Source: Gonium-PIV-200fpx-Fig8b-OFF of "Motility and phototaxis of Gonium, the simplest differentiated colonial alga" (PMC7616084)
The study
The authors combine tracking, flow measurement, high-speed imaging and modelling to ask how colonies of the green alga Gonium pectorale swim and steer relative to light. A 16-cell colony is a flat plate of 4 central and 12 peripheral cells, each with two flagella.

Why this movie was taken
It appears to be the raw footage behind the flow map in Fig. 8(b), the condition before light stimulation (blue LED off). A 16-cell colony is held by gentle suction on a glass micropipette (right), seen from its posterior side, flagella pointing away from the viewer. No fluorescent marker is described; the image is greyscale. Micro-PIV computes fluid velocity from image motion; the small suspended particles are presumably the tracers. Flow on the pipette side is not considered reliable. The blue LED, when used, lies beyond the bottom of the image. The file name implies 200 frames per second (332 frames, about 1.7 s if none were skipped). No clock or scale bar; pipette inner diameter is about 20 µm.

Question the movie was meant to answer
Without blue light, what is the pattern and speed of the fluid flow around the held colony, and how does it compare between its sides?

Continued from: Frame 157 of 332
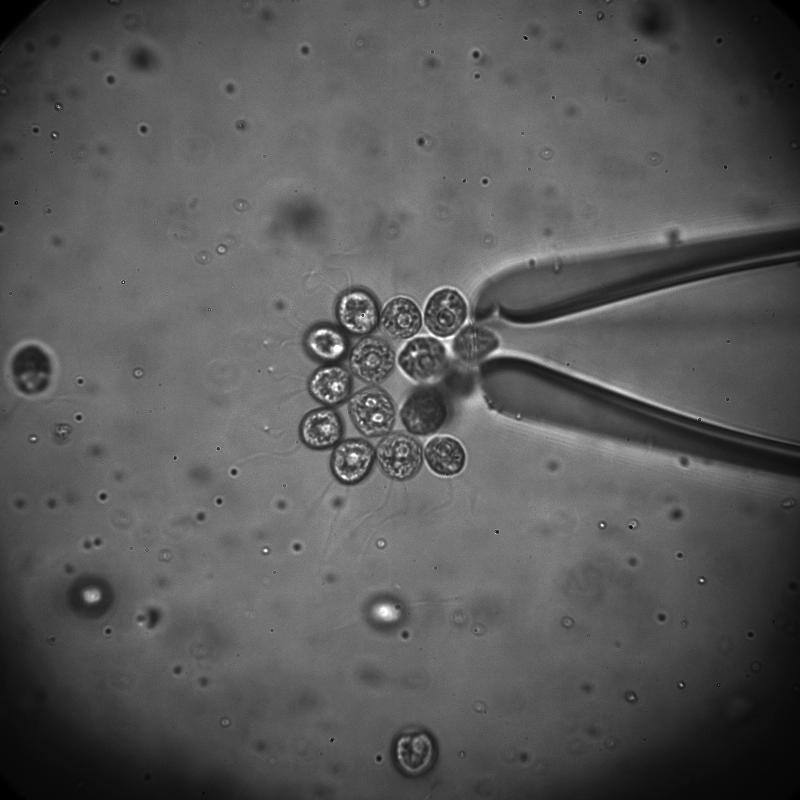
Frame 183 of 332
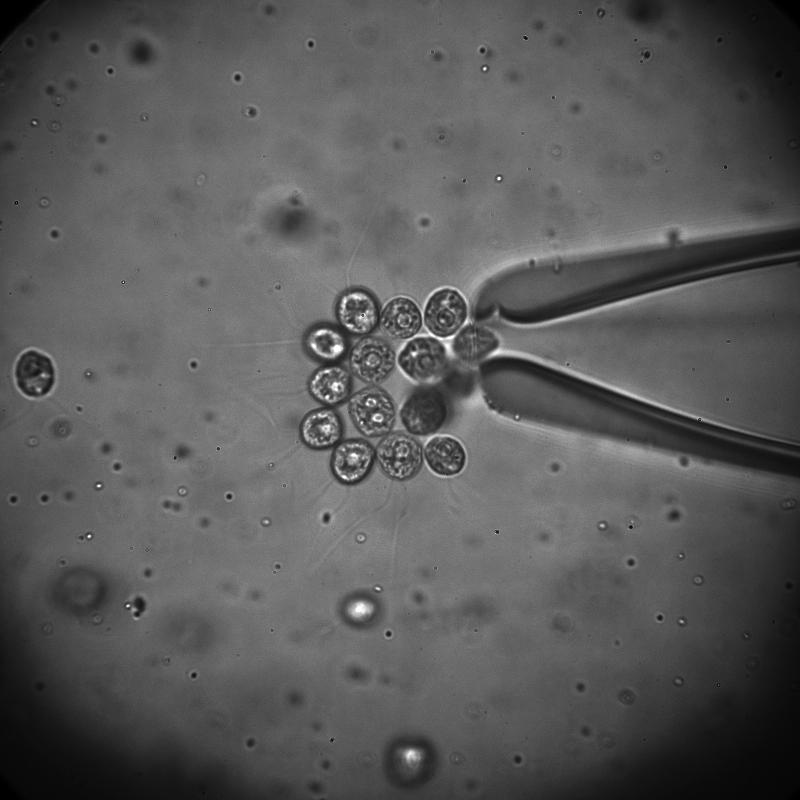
The colony completes another recovery and power stroke on the LED-side flank. A tracer about 1.5 cell widths out slips back toward the pipette and is drawn toward the colony until frame 166, as folded flagella return. It then runs about two-thirds of a cell width away from the pipette as the filaments straighten into a long fan. This surge starts near frame 169, roughly 16 to 20 frames after the last, so the previous long gap was not a lasting slowdown. A tracer nearer the corner surges only from about frame 174, suggesting a lag along the flank.

Free-edge flagella uncurl and extend by frame 166, before the LED-side fan forms, so these cells remain out of step.

The flow is fastest where it rounds the LED-side corner: two tracers there travel more than a full cell width, moving on even while the mid-flank recovers. Elsewhere on the LED side and on the opposite flank, tracers drift about a third to a half of a cell width, with no clear bias between the flanks.

The bright single cell surges with the flow from about frame 170. Two rounded cells on the LED side lose focus, so they are changing depth, by swimming or axial flow.

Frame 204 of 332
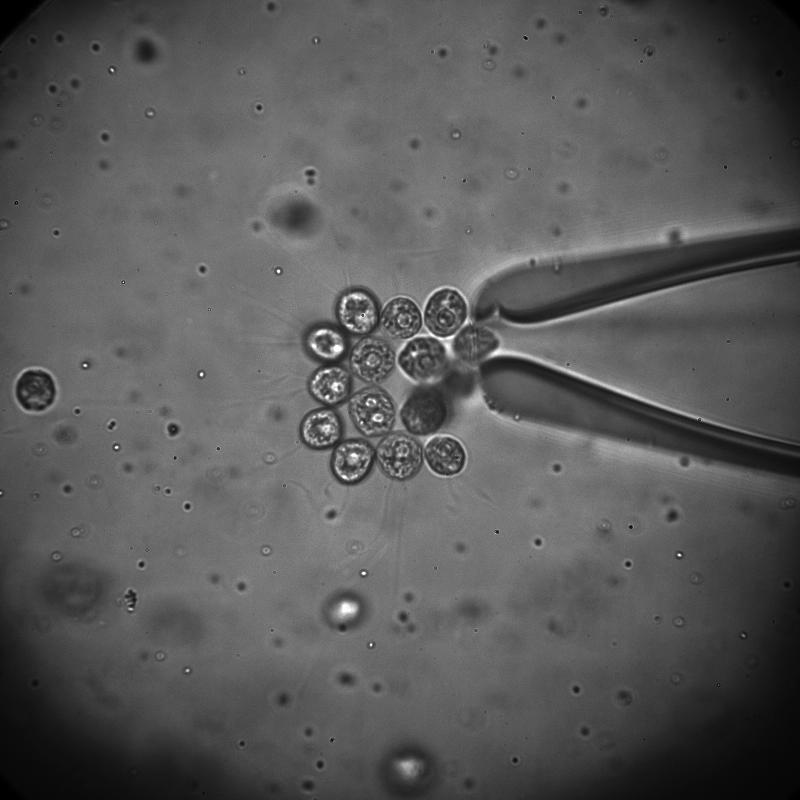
The colony's opposite flank delivers a clear power stroke while the LED-side flank is mostly in recovery. Flagella of the far-corner cell, extended at frame 183, swing toward the pipette and are strongly bent by about frame 195. A tracer nearly two cell widths off this flank runs about a full cell width toward the pipette, fastest near frame 186.

On the LED side, the straight fan gives way to curved, hooked flagella by about frames 190 to 193, then long, straighter filaments return from about frame 196. A dark tracer near the corner is drawn toward the colony and slightly back toward the pipette by frame 193, then stalls. Tracers nearer the pipette begin to move away from it again from about frame 200, some 30 frames after the last surge began, so the beat is irregular and the corner lags.

Free-edge pumping also peaks early: a tracer there runs about half a cell width toward the opposite flank by frame 193, then slows. The two flanks therefore pump out of phase here, so the larger run on the opposite flank does not show a lasting bias.

The bright LED-side cell slides away from the pipette after frame 190 while the nearby corner tracer stalls, supporting self-propulsion. The large cell beyond the free edge advances against the swirl, recoils and advances again, probably rocking with its own breaststroke.

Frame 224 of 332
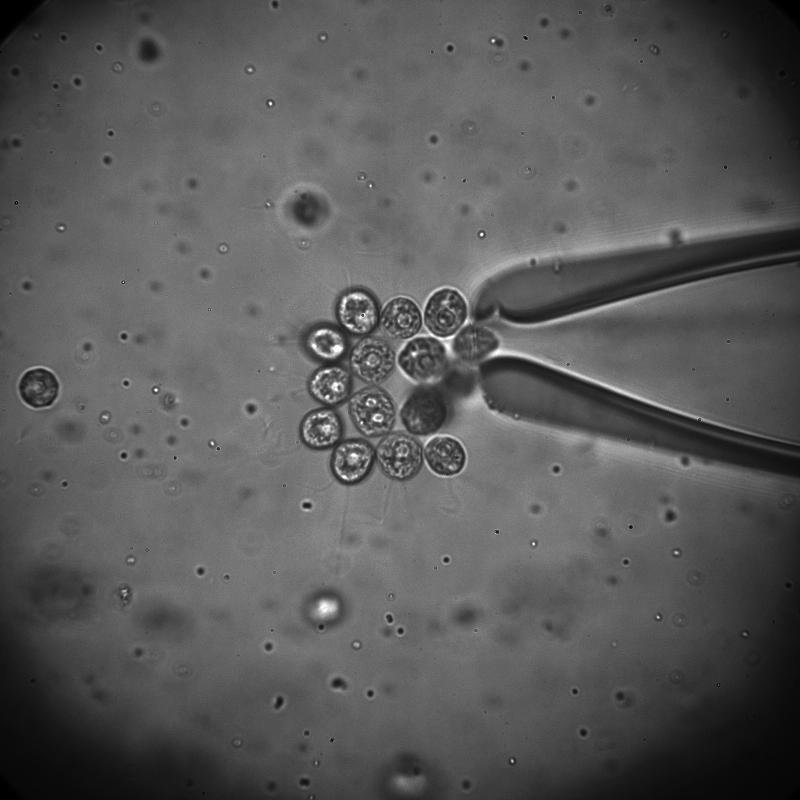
The colony's LED-side flank delivers its delayed power stroke, recovers, and begins another. A tracer about two cell widths off its corner runs some two-thirds of a cell width away from the pipette between frames 204 and 211, stalls until about 221 while being drawn slightly toward the colony, then moves off again. This stroke began about 30 frames after the last, the next only 13 to 17 frames later, so timing is irregular rather than simply slow. The corner and mid-flank flagella, bent during the stall, are long again by frame 224.

Along the free edge, a close tracer loops outward before turning toward the opposite flank, while a farther one advances about three-quarters of a cell width and loses focus, consistent with phase-shifted flagella and axial flow.

The opposite flank also strokes: its far-corner flagella extend again by about frame 212 and swing toward the pipette by 220. Most tracers there move a third to a half of a cell width toward the pipette, one near the flank moves over three-quarters, mostly after frame 212, and one pair covers more than a full cell width. A rounded cell beside that pair comes into focus with a faint flagellum, so it may be stirring the water as well; the pair cannot establish bias. The bright LED-side cell barely moves during the first surge and slides outward from about frame 217, again probably propelling itself.

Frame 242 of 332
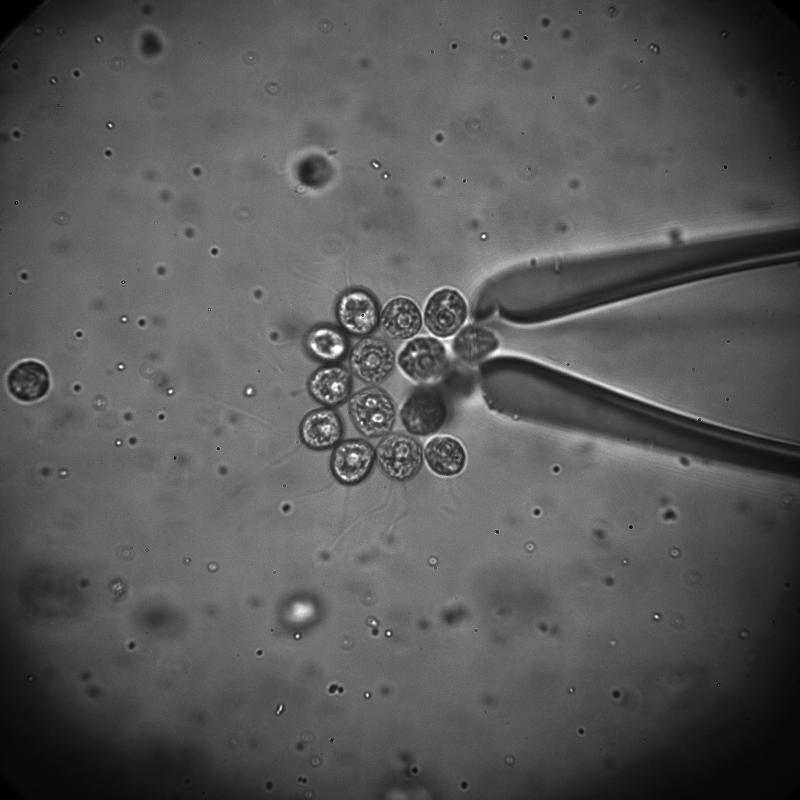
The colony's free edge passes from recovery into a power stroke, and the swirl swells with it. Its hooked flagella uncurl and extend by about frame 233. A tracer beside these cells first moves outward and slightly toward the LED side, then runs over half a cell width toward the opposite flank from frame 233, turning from dark to bright as it changes depth.

The rounded cell off the far corner jumps away from the colony mostly between frames 230 and 236. Extended colony flagella reach toward it then, but a tracer pair farther along the flank shifts only about a third as far. The cell may be pushed by those flagella, swim with its own, or both; the frames do not separate these.

On the LED-side flank, tracers drift about a third to a half of a cell width away from the pipette, and the long fan ends swept toward the free edge. The bright cell there waits until about frame 233, then slides over half a cell width away from the pipette, again partly out of step with the tracers. On the opposite flank, two tracers nearer the glass move only about a tenth of a cell width; the wall may slow them, so this does not show bias.

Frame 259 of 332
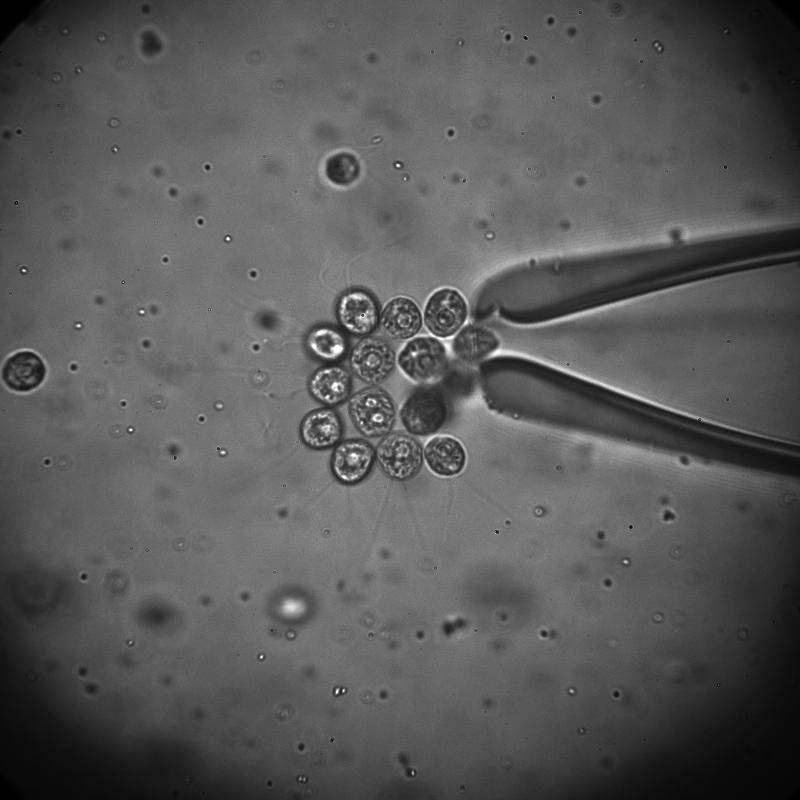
The colony's free edge finishes its power stroke and resets while the LED-side flank passes through recovery. A close free-edge tracer moves toward the opposite flank until about frame 248, stalls, and creeps on by 259. Free-edge flagella are extended around frames 251 to 256, and a tracer off the far corner then speeds up, suggesting a new stroke.

On the LED-side flank, a near tracer shifts only about a fifth of a cell width away from the pipette. The bright cell there slips outward, back toward the pipette by about frame 251, then outward again as the flagella form a straight, splayed fan.

Opposite-flank tracers move a sixth to a half of a cell width toward the pipette; the unequal phases prevent ranking. The rounded cell there sharpens, shows a filament and travels about three-quarters of a cell width, outpacing a nearby pair, so it probably swims as well as drifting with the flow. The large cell beyond the free edge advances with the swirl, then recoils while an adjacent tracer keeps going, supporting its own beating.

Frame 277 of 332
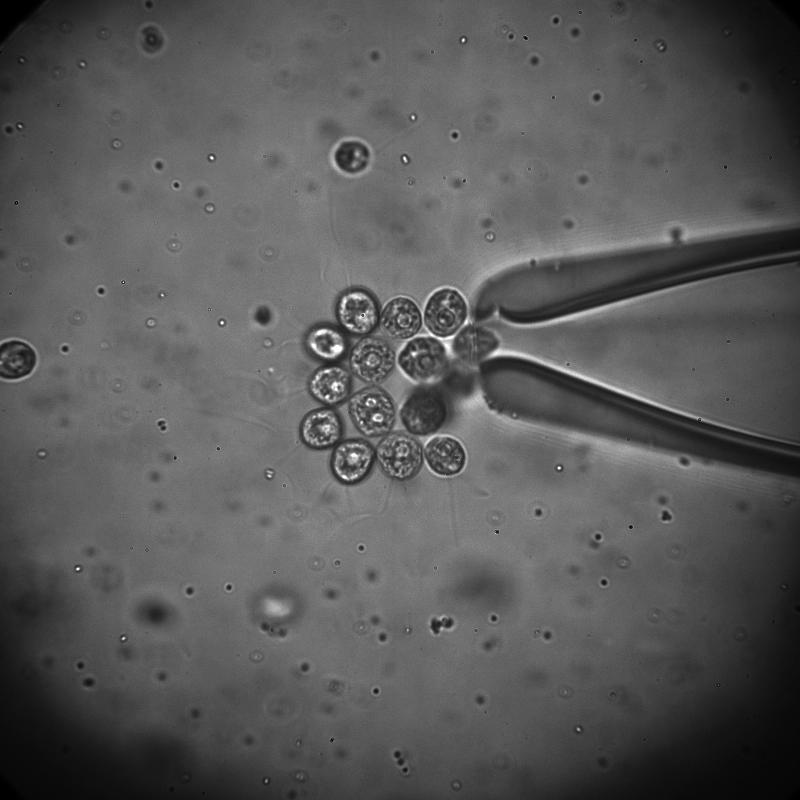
The colony's LED-side flank goes through a clear power stroke and then into recovery. A long straight fan of flagella sweeps toward the free edge until about frame 265, then bends from frame 268 and is arched or hooked by 274. A tracer about two cell widths from the cells moves roughly 25 pixels away from the pipette, mostly before 268, then nearly stalls; a clump farther out follows the same course over about 15 pixels.

The cells remain out of step. The pipette-side cell on this flank has a straight filament again by frame 277 while its neighbours' are folded, and the far-corner cell has replaced its hooked filament with a long extended one.

The bright LED-side cell moves outward and stalls with these tracers, even slipping back slightly, so here flow explains most of its motion. Opposite-flank tracers shift only about 3 to 10 pixels, many of them far out. The LED side moves more in this interval, but it includes that flank's power stroke, so it shows no lasting bias.

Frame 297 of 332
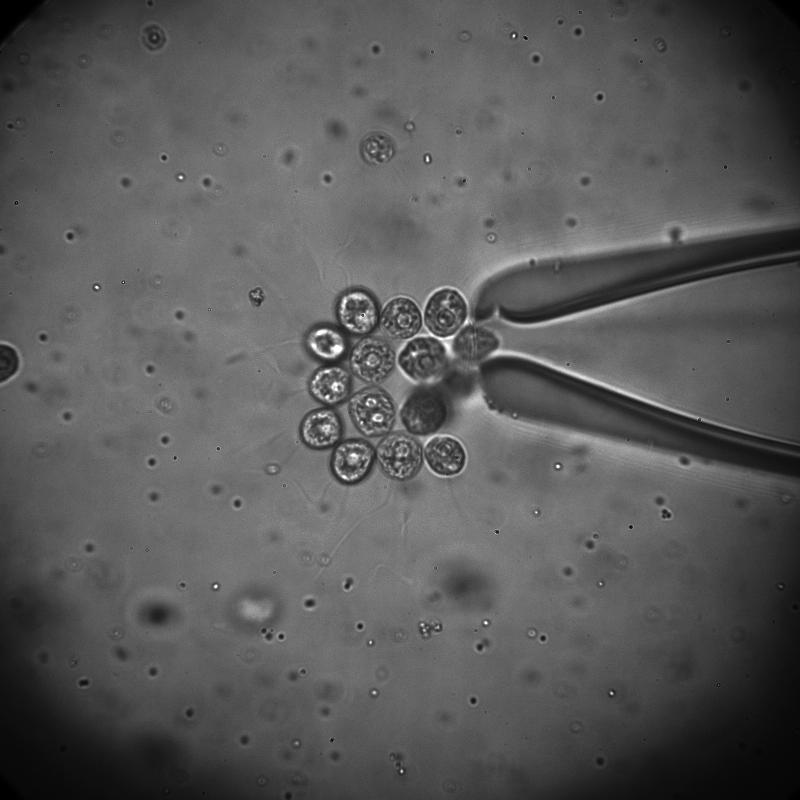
The colony's LED-side flank recovers and then drives another power stroke. Its mid-flank flagella are still folded or short until about frame 284, then extend as a long straight fan by 287 to 290, and by 297 the longest sweeps toward the free edge. A near tracer is first pushed outward, runs about half a cell width away from the pipette between 284 and 290, and then slows. The next surge therefore comes some 25 frames after the last, within the irregular range. A tracer farther out moves more evenly, a little over half a cell width in all, probably because pulses from out-of-phase cells average out there.

Off the far corner, a clump moves outward until about 287, then turns toward the opposite flank while sharpening into grains, so axial flow again accompanies the swirl.

On the opposite flank, the rounded cell and an adjacent tracer both move over half a cell width toward the pipette, so here flow explains most of the cell's motion. These sums resemble the LED side's, again without clear bias.

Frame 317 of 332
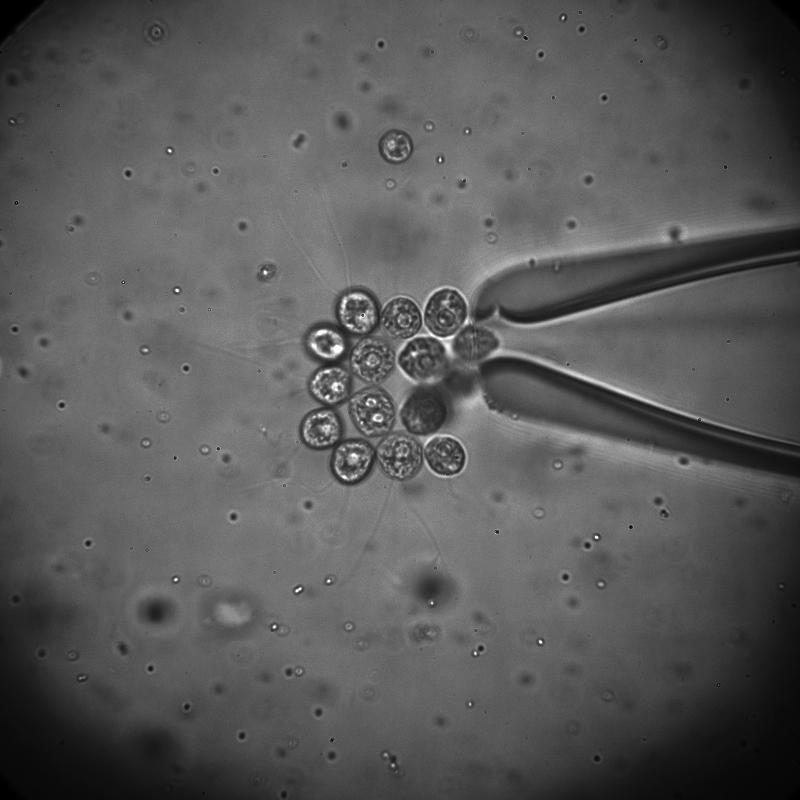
The colony's LED-side flank finishes its power stroke, recovers and starts another. Mid-flank flagella stay long until about frame 300, bend and fold through 307 to 310, then form a straight fan again by 314 to 317. A near tracer moves away from the pipette until about 304 and slows, while a neighbour is drawn toward the colony. Both are pushed outward after 314, when a blurred body nearby also lurches away from the pipette. This surge comes roughly 30 frames after the last, again irregular.

The cells remain out of step: some free-edge filaments are hooked near frame 314 while the LED-side fan is straight. A clump off the far corner curves more than half a cell width around it toward the opposite flank, carried by the clockwise swirl.

The bright LED-side cell moves outward, slips back during recovery and moves outward again, so here flow largely sets its rhythm. Opposite-flank tracers drift a quarter to a half of a cell width toward the pipette, much like most LED-side ones in the other direction. One rounding the LED-side corner travels a full cell width, so flow is again fastest at the turn rather than on either flank.

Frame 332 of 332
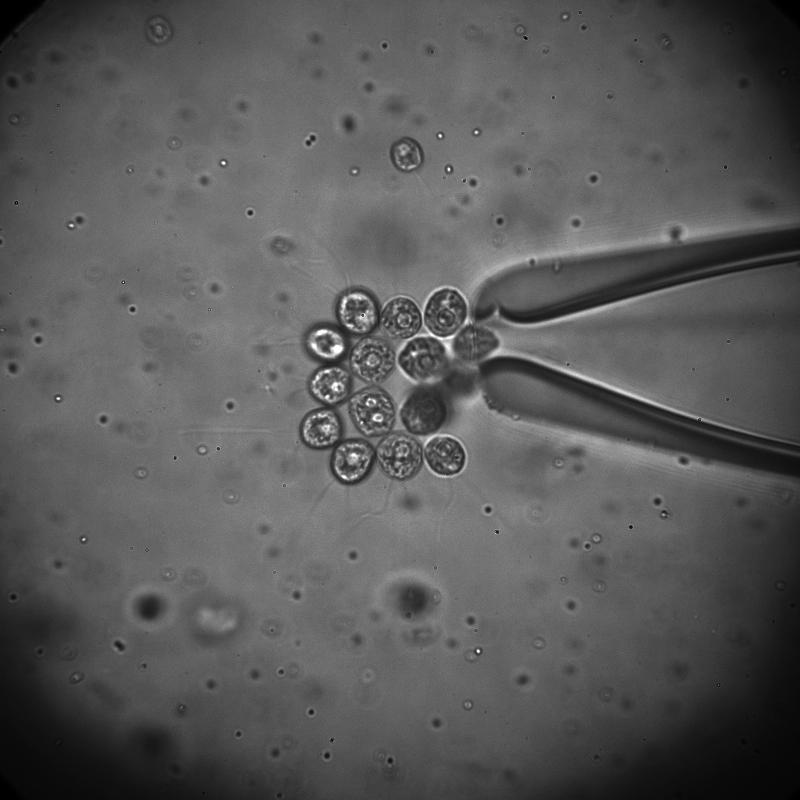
The colony's LED-side flank finishes a power stroke and recovers, still out of step with the free edge. Its straight fan sweeps and bends through about frame 322, and by 332 mid-flank filaments are kinked and folded. The bright cell moves about a third to half a cell width away from the pipette until about frame 325, then stalls and slips slightly back, again following the pulse. A tracer near the corner turns inward toward the free edge while going from dark to bright to ringed, so axial flow persists. At the free edge's LED-side end, a filament is long and straight at frame 332.

A clump off the far corner moves first outward, then more than half a cell width around toward the opposite flank. Far-corner flagella there, extended at frame 317, fold into hooks by about 323. The rounded cell and several tracers advance about a quarter of a cell width toward the pipette. Two blurred tracers between it and the flank run much farther, about one and a half to two-thirds of a cell width apart in distance covered, with the rounded cell's flagellum sweeping beside them, so it may be driving them.

Over the whole movie, the unstimulated colony sustains a pulsed clockwise swirl with irregular, phase-shifted strokes. Within about two and a half cell widths of the cells the flanks pump alike. Farther out the opposite flank flows faster, but free swimmers, tracer depth and the short record prevent calling that a real bias.

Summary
Gonium has no nervous system, so a colony's motion is the sum of its cells' separate flagellar strokes. Suction stops this colony from swimming or spinning, and its flagella pump water instead. Throughout the movie (about 1.7 s at 200 frames per second) tracers circle it clockwise: away from the pipette on the LED-side flank, past the free edge, and toward the pipette on the opposite flank. This is probably the reaction to the slanted peripheral strokes whose in-plane part spins a free colony (PMC7616094).

The swirl is pulsed. Near the LED-side flank, flow surges as flagella form a straight fan and stalls or slips back as they fold. About a dozen surges come on average some 24 frames apart (about 8 Hz), with intervals from roughly 11 to 36 frames, so the rhythm is irregular. The opposite flank and free edge pulse too, often in a different phase: the opposite flank surges near frame 186 while the LED side recovers. The held cells stayed in place and looked intact.

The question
Partly. The pattern is clear: a sustained clockwise swirl, opposite in direction on the two flanks and generally strongest past the free edge and its corners. Taking the pipette mouth as 20 µm and the frame rate as 200 per second, mean speeds are about 70 to 90 µm/s within roughly one to two cell widths of either flank, around 90 to 130 µm/s off the free edge, and 300 to 400 µm/s in the fastest surges.

Averaged over the whole movie, the two flanks cannot be told apart within about two and a half cell widths of the cells. Farther out, the opposite flank flows faster (about 80 against 45 to 50 µm/s), and this remains after leaving out tracers around the free-swimming cells. It could reflect other swimmers, tracer depth or the pipette geometry, so one short record does not establish a bias. In the light-on recording of the same colony, the order of the flanks is reversed, so the measurement can register a difference between them.

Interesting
1. Strokes are irregular and out of step around the rim (frames 57 to 103, 183 to 224). Pulses near the LED-side corner trail those of the mid-flank by about 3 frames (15 ms), a weak but consistent lag. Weak coupling could smooth thrust and let each cell adjust independently to light. I am confident of the lag, less of the irregularity, since weak strokes may be missed. Test: track each flagellum's phase at higher speed over hundreds of beats, varying viscosity.

2. Tracers near the colony change focus (frames 103, 157, 332), and about four in five of the changes go from dark to bright rather than back. Such changes are rarer far away. A one-way drift suggests flow along the colony's axis, probably from thrust. Fairly sure of the drift; whether it runs toward or away from the viewer is unknown. Test: calibrate focus with beads, or film the colony side-on.

3. Single rounded cells, some with visible flagella, move near the colony, sometimes in step and sometimes out of step with tracers (frames 22, 119, 137). The bright one on the LED side has two filaments and rocks against the flow at times, so it probably swims. They could be cells shed from Gonium colonies or contaminating unicells; identity is a guess. Test: genotype isolated cells, and repeat the PIV with them masked or filtered out.

